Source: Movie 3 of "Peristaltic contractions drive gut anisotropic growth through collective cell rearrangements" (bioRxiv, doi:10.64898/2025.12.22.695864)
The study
The authors ask how the embryonic chicken gut grows in length. They use the caecum, one of a pair of straight gut tubes protruding from the main tract, in organ culture, and test what muscle contraction and cell proliferation do in its growth.

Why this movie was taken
It is part of the basic description of the culture system, at the start of a 3-day culture. A whole caecum from an embryonic day 10 (E10) embryo, cut off at its junction with the main tract, lies in a PDMS canal (internal dimensions 0.8 x 1 mm) that prevents drift, in medium at 38.5 °C. No drug treatment is stated for it. Single panel, greyscale stereomicroscope view from above, no fluorescent marker. The elongated grey body is the caecum; which end is proximal is not marked. The clock runs from 00 min 00 s to 09 min 57 s. The legend states one image per second, but only about half the file's 600 frames are distinct. No scale bar.

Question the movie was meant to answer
Does the isolated caecum move in culture, and if so where, how often and in what pattern?

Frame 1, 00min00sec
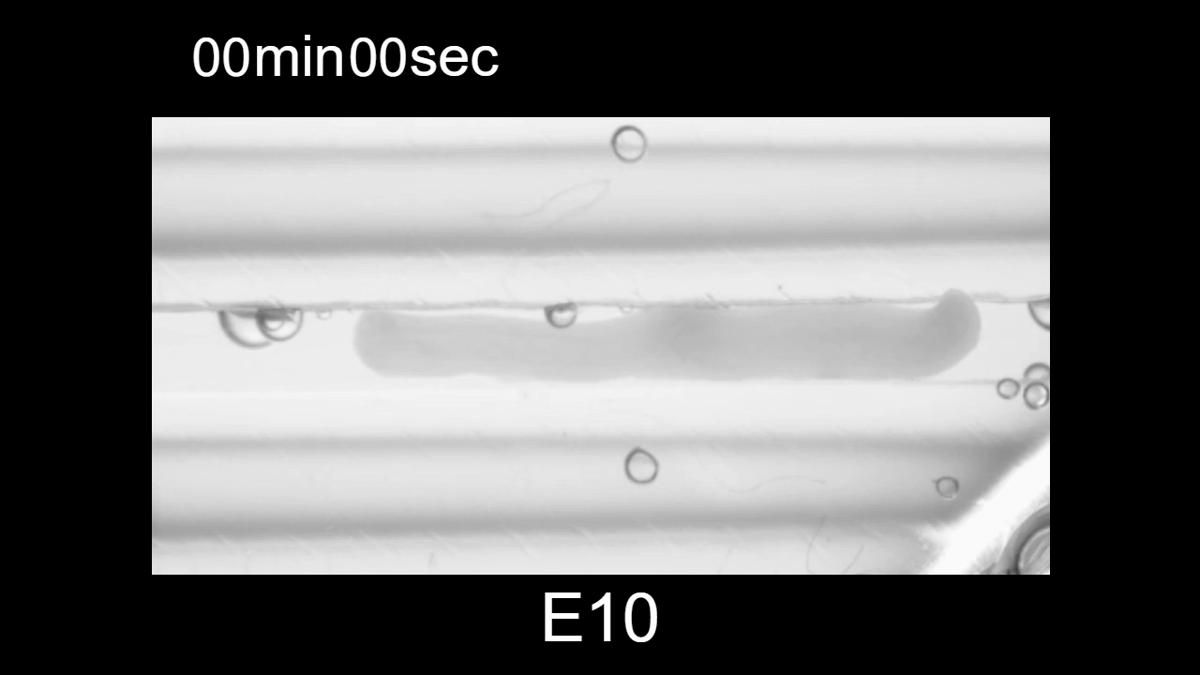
The caecum is a blind-ended tube: an inner epithelium surrounded by mesenchyme, a smooth muscle layer, developing enteric neurons and a thin outer covering. In embryonic chick gut, waves of contraction appear once circular smooth muscle forms a closed ring. Up to E9 they need calcium but are unaffected by blocking nerves with tetrodotoxin (PMC5319669). Calcium rises spread between coupled cells, and myosin then tightens the ring, so a constriction can travel. Longitudinal muscle matures later, so I would expect local narrowing more than strong shortening here. With the main tract cut away, any waves must arise within the caecum itself, and the movie asks where they start, how often and which way they run. The wider study asks whether such contractions contribute to elongation.

At time zero the caecum is an intact, nearly straight tube with one end curled against the canal wall. No sharp constriction is present. The half nearer the curl is visibly thicker than the other, and a darker band marks where they meet. At E9 to E12 the caecum has such a mid-length landmark, with a thinner proximal and a thicker distal part (PMC11903454). The band is therefore probably anatomy and the curl probably the blind distal tip, though neither end is marked.

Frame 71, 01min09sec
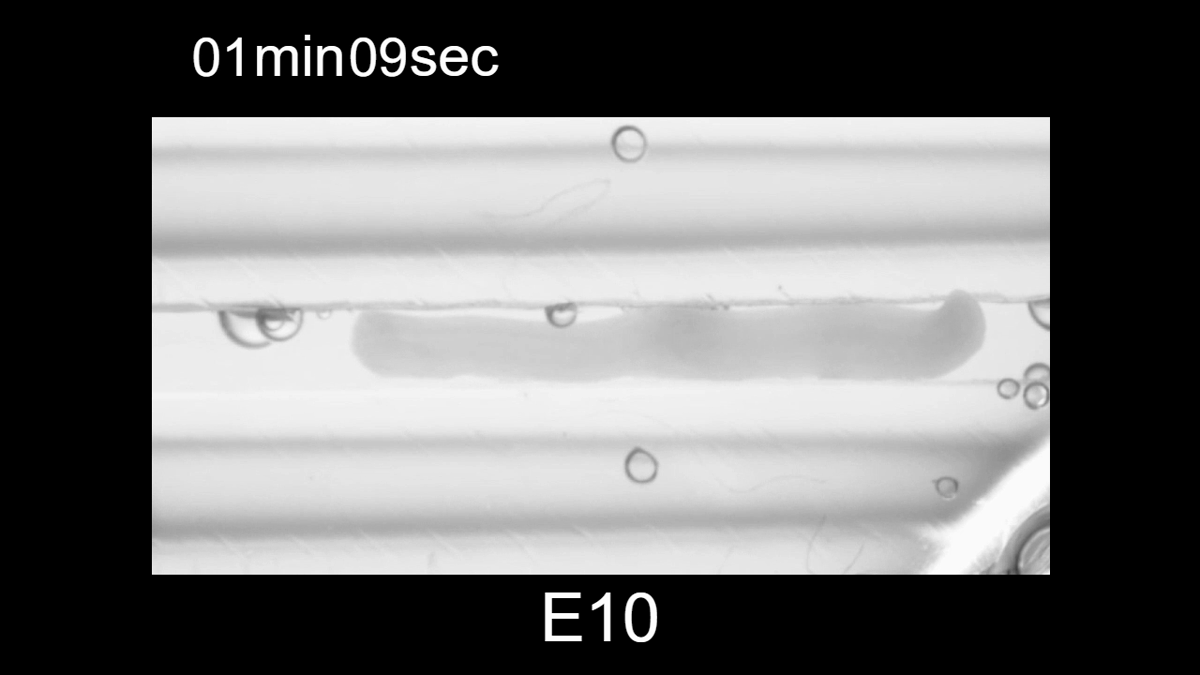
A ring of circular muscle has contracted near the uncurled, thinner end and is now running along the caecum toward the curl. The organ rests until about 00:39. Then tissue just inside that end narrows and pales, and the end is pushed outward by about 1% of organ length. The narrowing crosses the mid-length band at about 01:00 and by 01:09 lies roughly 70% of the way along, just in front of the curl. It covers about 2% of organ length per second, and in the thinner half it reduces the width by about 7%.

Both sides of the tube move inward together and the tissue pales as the ring passes, which fits circular squeezing better than bending or rolling. Steady progress along the axis fits excitation relayed between coupled muscle cells. As the ring advances, the uncurled end falls back and the curl is pushed out by nearly 1%, so tissue or luminal fluid is probably displaced ahead of it. The whole organ is about 1% longer than at the start, far too fast for growth.

The mid-length band persists as the ring passes, so it is a regional difference and not a held contraction.

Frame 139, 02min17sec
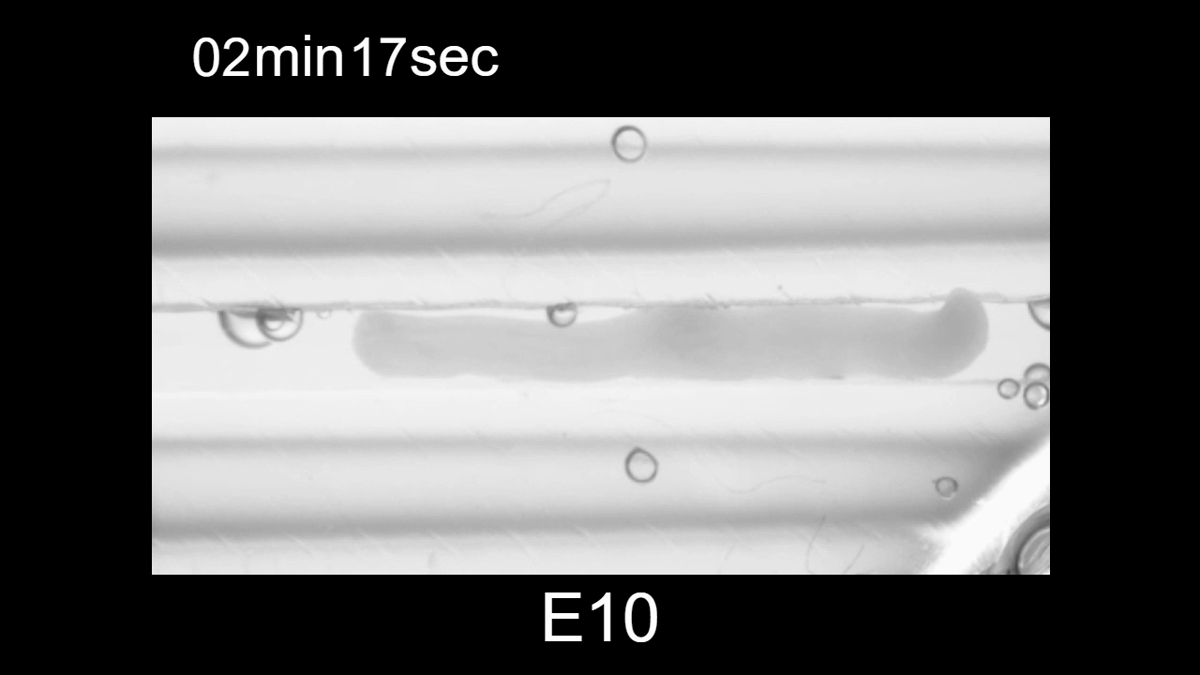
The caecum's first wave fades and a second follows the same path, this time reaching the curl. The first ring disappears at about 01:14, some four-fifths of the way along, and the curled end settles back by about 01:25. A new ring starts at the uncurled end at 01:31, about 52 seconds after the first, and again pushes that end outward by about 1% of organ length. It passes the mid-length band at about 01:50, opens a gap beside it at 01:54, and narrows the tube behind the curl from about 02:06. The bend is pushed outward by about 1.4% by 02:17, consistent with tissue or fluid collecting ahead of the ring.

Two starts from the same place suggest a pacemaking site near the uncurled end, probably the proximal, cut end. In other E10 caeca separated from the main tract, the most proximal region also starts waves often (PMC11903454). Injury from the cut could contribute, although in that study the site was also active at E12 with the main tract attached. Both waves move at about 2% of organ length per second in each half, so the mid-length band does not stop them. Two intervals are too few for a rhythm.

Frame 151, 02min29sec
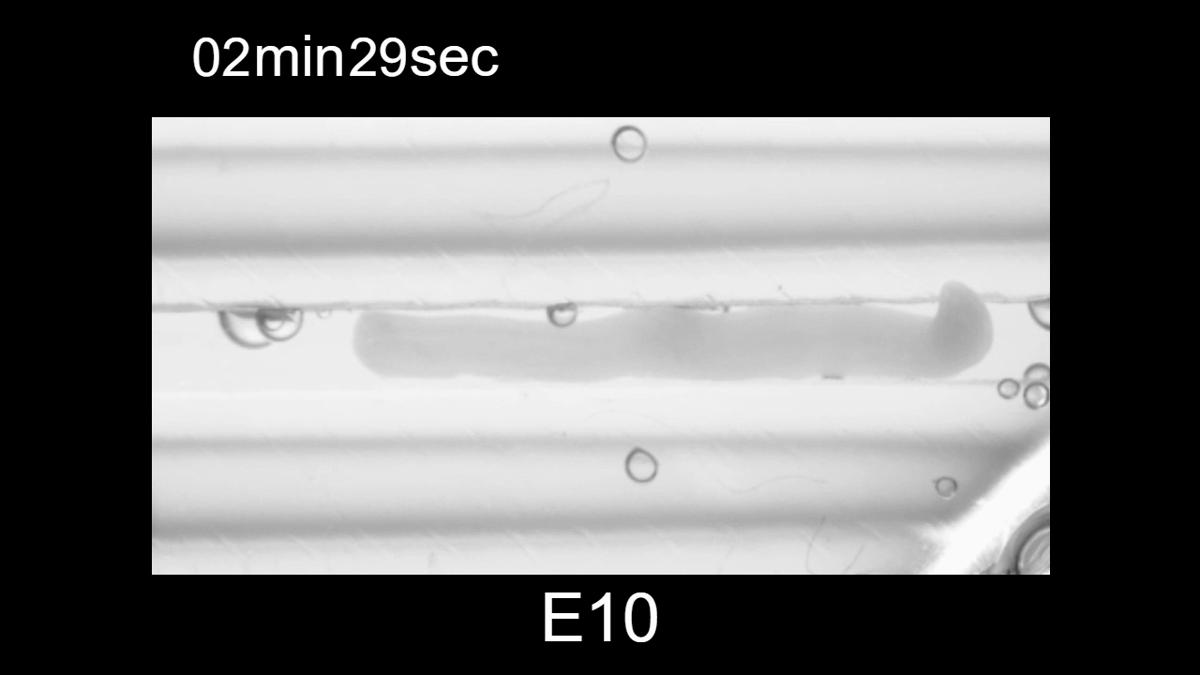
The caecum now starts contractions at its other end too, and these run back from the base of the curl toward mid-length. At about 02:17, as the second wave arrives at the curl, a new ring forms just behind it, about four-fifths of the way along. It travels away from the curl and reaches the mid-length band as the gap that opens there at about 02:25. Its speed, about 2% of organ length per second, matches the earlier waves. At about 02:26 another ring follows from nearly the same place. The two narrowings seen together, one beside mid-length and one behind the curl, are therefore successive waves running in the same direction.

Muscle at this site contracted with the passing wave only about 13 seconds before, so it recovers quickly. The arriving wave may have triggered it, or the site may have its own rhythm.

The narrowing behind the curl also deepens and the bend fills, darkens and is pushed outward by a further 0.8% of organ length. The opposite end stays put, so this is not sliding. Tissue or luminal fluid is probably being pushed into the tip.

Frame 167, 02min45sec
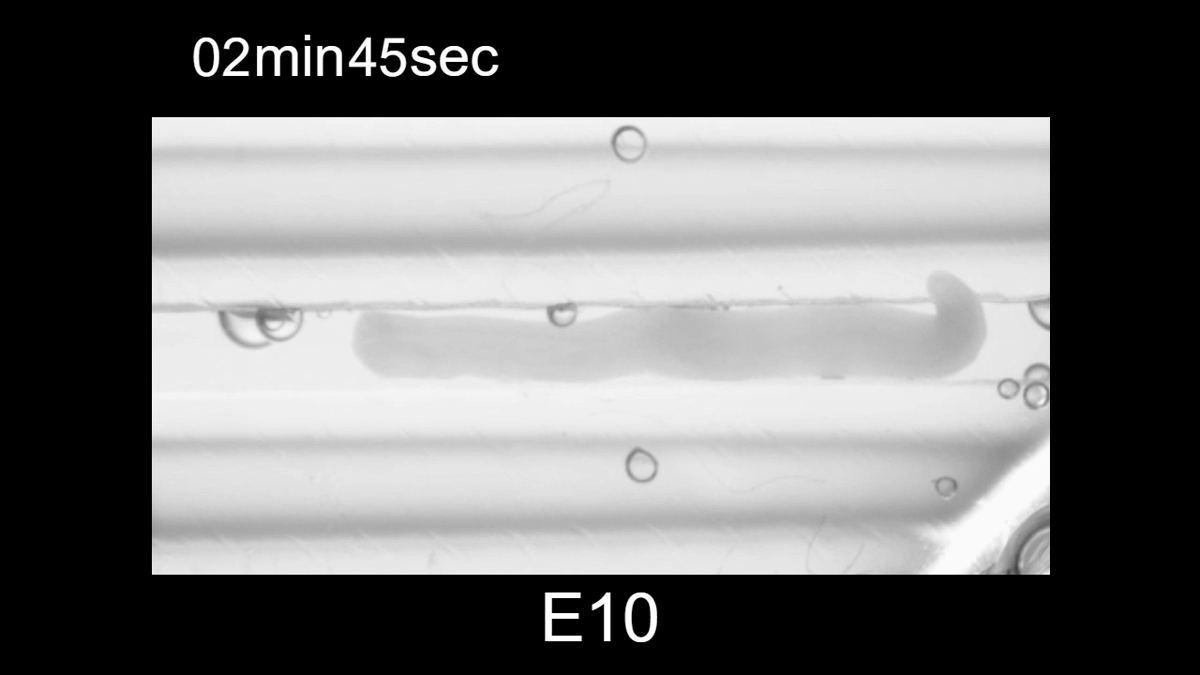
Contraction now spreads both ways from the base of the curl: into the tip, and back toward mid-length as a short burst of waves. From about 02:30 the tip rises farther over the canal wall, and from 02:37 it is a thinner, paler hook bending back toward mid-length, as expected if its muscle squeezes tissue or fluid out. The outer bend draws in by about 1.2% of organ length while the opposite end stays put, so curling explains part of this.

The first back-running ring fades at the mid-length band at about 02:33. The second follows it and passes beside the band at about 02:38 to 02:42, and a third leaves the base of the curl at about 02:35. Rings pass any one place about 12 to 13 seconds apart. The gap beside mid-length seems to persist because successive rings pass through it, not because one contraction is held.

A wave that splits in two directions marks its own origin, so the curl's base is probably a second starting site. In other E10 to E12 caeca the distal region also starts waves often (PMC11903454). The bending of the tip needs something uneven, such as stronger contraction along its inner side or the wall acting as a pivot.

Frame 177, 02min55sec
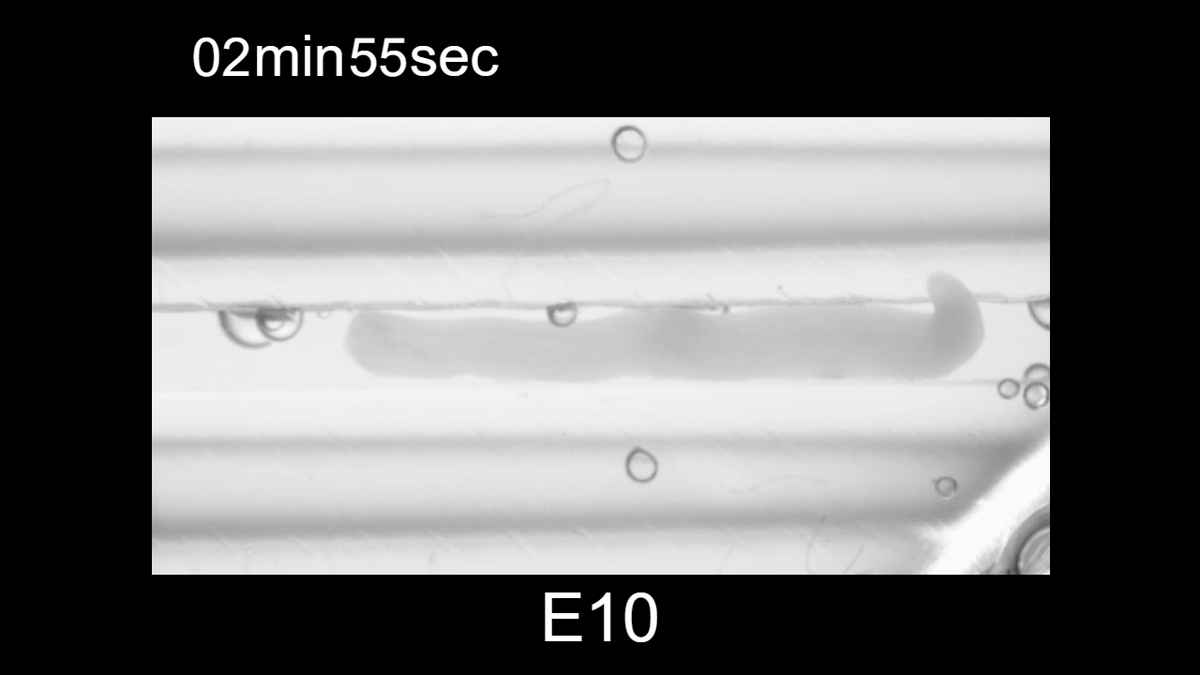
Waves now approach mid-length from both sides. In the thinner half a ring starts at the uncurled end at about 02:51, pushing that end outward by about 1.2% of organ length and tapering it, and by 02:55 it has moved about 15% of the way along. This is the third start there and comes 80 seconds after the second, so that site is active but not regular. The outer bend of the curl draws in by only about 0.3%, so sliding cannot explain the movement of the uncurled end. The muscle just inside it is squeezing tissue outward.

In the thicker half the third ring from the base of the curl is still running toward mid-length, and lies beside the band by 02:55. The gap there is this ring passing.

The curled end keeps its hooked form with little sign of release, so its muscle may be holding tension, or the bent tip may be propped on the canal wall.

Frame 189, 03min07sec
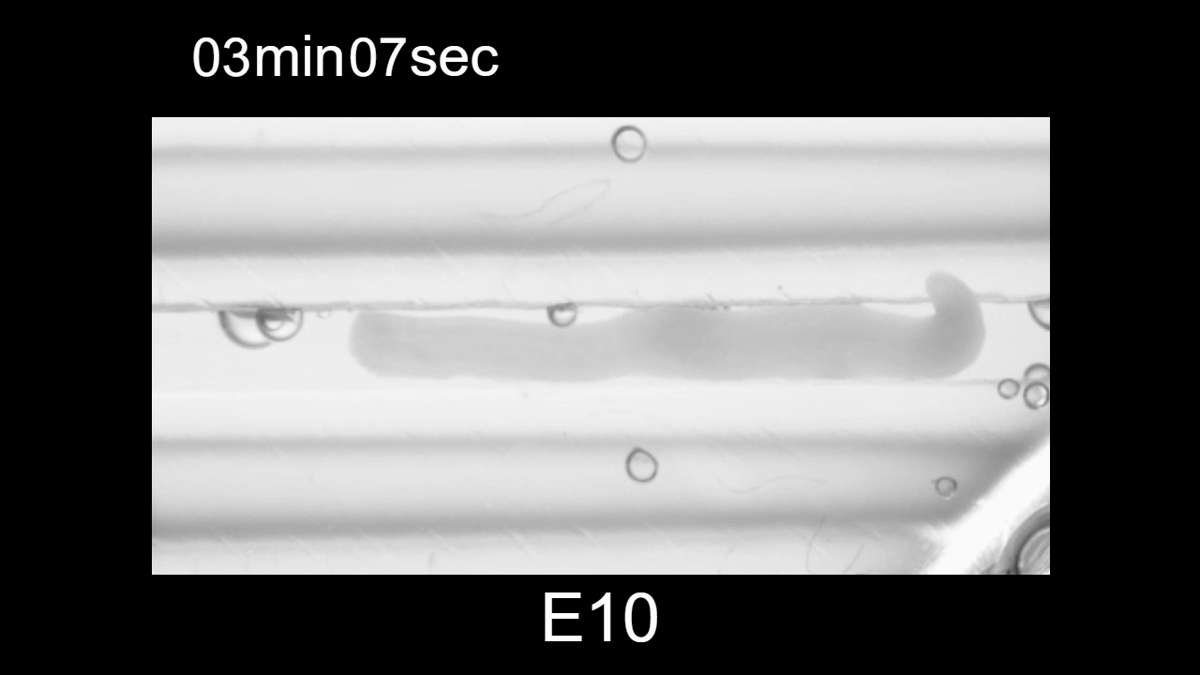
The caecum's two sets of waves remain separate, and a new one begins behind the curl. The third back-running ring reaches the mid-length band at about 03:00 and fades there, and the band then darkens and the tube widens toward the wall as its muscle relaxes. In the thinner half the ring from the uncurled end keeps advancing and is just short of the band by 03:07. Behind it the end draws back by about 0.6% of organ length and becomes blunter, so the lengthening was brief and reversible, as expected of muscle activity and not growth.

From about 03:03 the tube narrows and pales just behind the curl, and by 03:07 the gap there is longer and deeper while the bend beyond it looks fuller and darker. Since the third ring left this place at about 02:35, this is a fresh start roughly 30 seconds later, slower than the burst before it. Nothing has travelled to it from mid-length, where the last ring faded.

The hook persists, so the tip has not fully relaxed.

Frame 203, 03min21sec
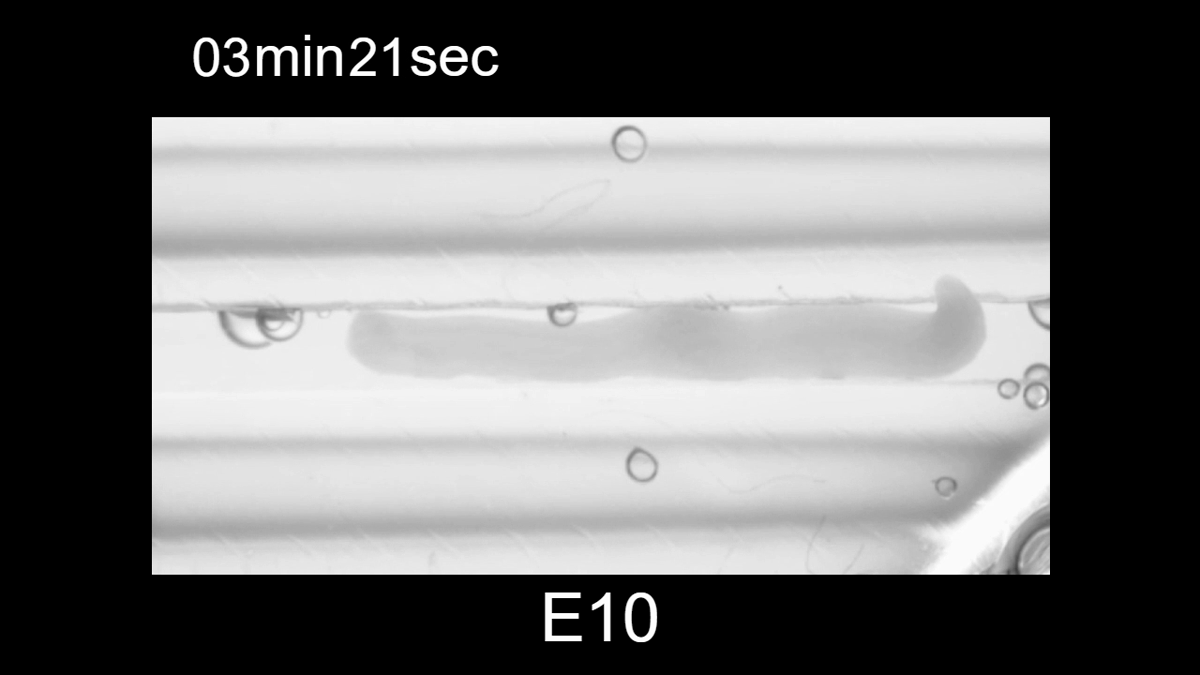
The contraction behind the curl has travelled back toward mid-length. Between 03:08 and 03:21 the narrow, paler ring moves steadily from the base of the curl to just on the curled-end side of the mid-length band, at about 1.5% of organ length per second. The small gap that opens beside the band at about 03:19 is this ring arriving, not a new start there. Behind it the tube widens to press on both canal walls, and the hook becomes shorter and blunter as the tip relaxes, which favours held muscle tension over simple propping.

The ring from the uncurled end reaches the mid-length band at about 03:12 and fades. The two rings were still far apart, so they did not meet head-on. Muscle at the band had contracted with the previous back-running wave only about 10 seconds earlier, so it may not have recovered.

At about 03:21 the uncurled end starts another ring, 30 seconds after its last, and is pushed outward again. Both ends of the caecum are therefore acting as starting sites, each with its own timing.

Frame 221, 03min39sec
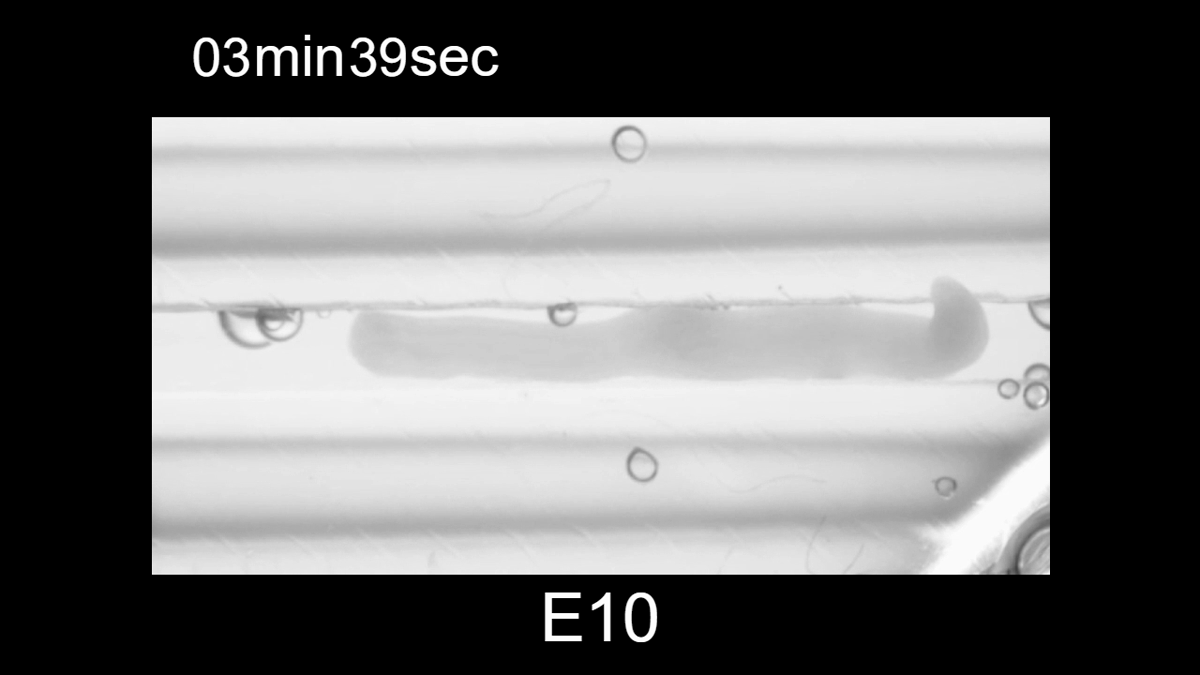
Two rings converge on the caecum's mid-length band and both die out there. The one from the curl passes beside the band at about 03:24 to 03:28 and fades at its far edge by 03:32. The one from the uncurled end crosses the thinner half and fades at the near edge at about 03:40, some 8 seconds later. In other embryonic chick gut, waves that collide annihilate each other (PMC5319669), but here each stops separately. The band, where the thin and thick parts join, may conduct poorly or may still be recovering. Two earlier waves did cross it, so it is not an absolute barrier.

From about 03:33 the tube narrows again behind the curl, and the ring is well formed by 03:36 to 03:39. Since the last ring was moving away from the curl, this is a new start at the curl's base, about 30 seconds after the one before, and not the mid-length gap travelling tipward. The bend looks fuller and darker and is pushed outward by about 0.5% of organ length, consistent with tissue or luminal fluid being squeezed into the tip.

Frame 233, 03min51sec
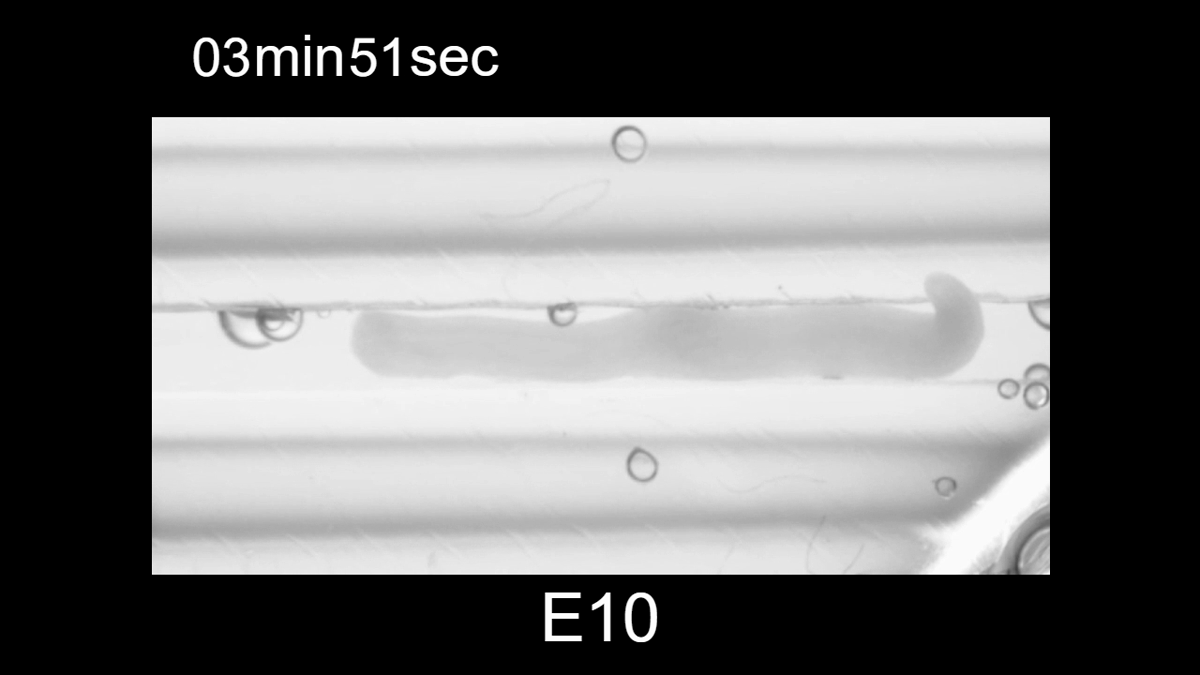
The contraction at the base of the curl now spreads in both directions. One front enters the tip: the bend loses its full, dark look, and from about 03:47 the tip is a thinner, paler hook reaching farther over the wall and back toward mid-length. The other front runs away from the curl, and by 03:51 its ring lies about 70% of the way along from the uncurled end. Behind the curl the tube widens back toward the wall as the muscle there relaxes.

The tip formed a similar hook at 02:37 to 02:45, also after a contraction began at the curl's base. This recurrence strengthens the case for a starting site there that feeds both the tip and the thicker half.

The outer bend draws in by about 0.9% of organ length and the opposite end by about 0.4%. Curling explains part of the first, and the second is recovery after its last ring. No new ring has started in the thinner half.

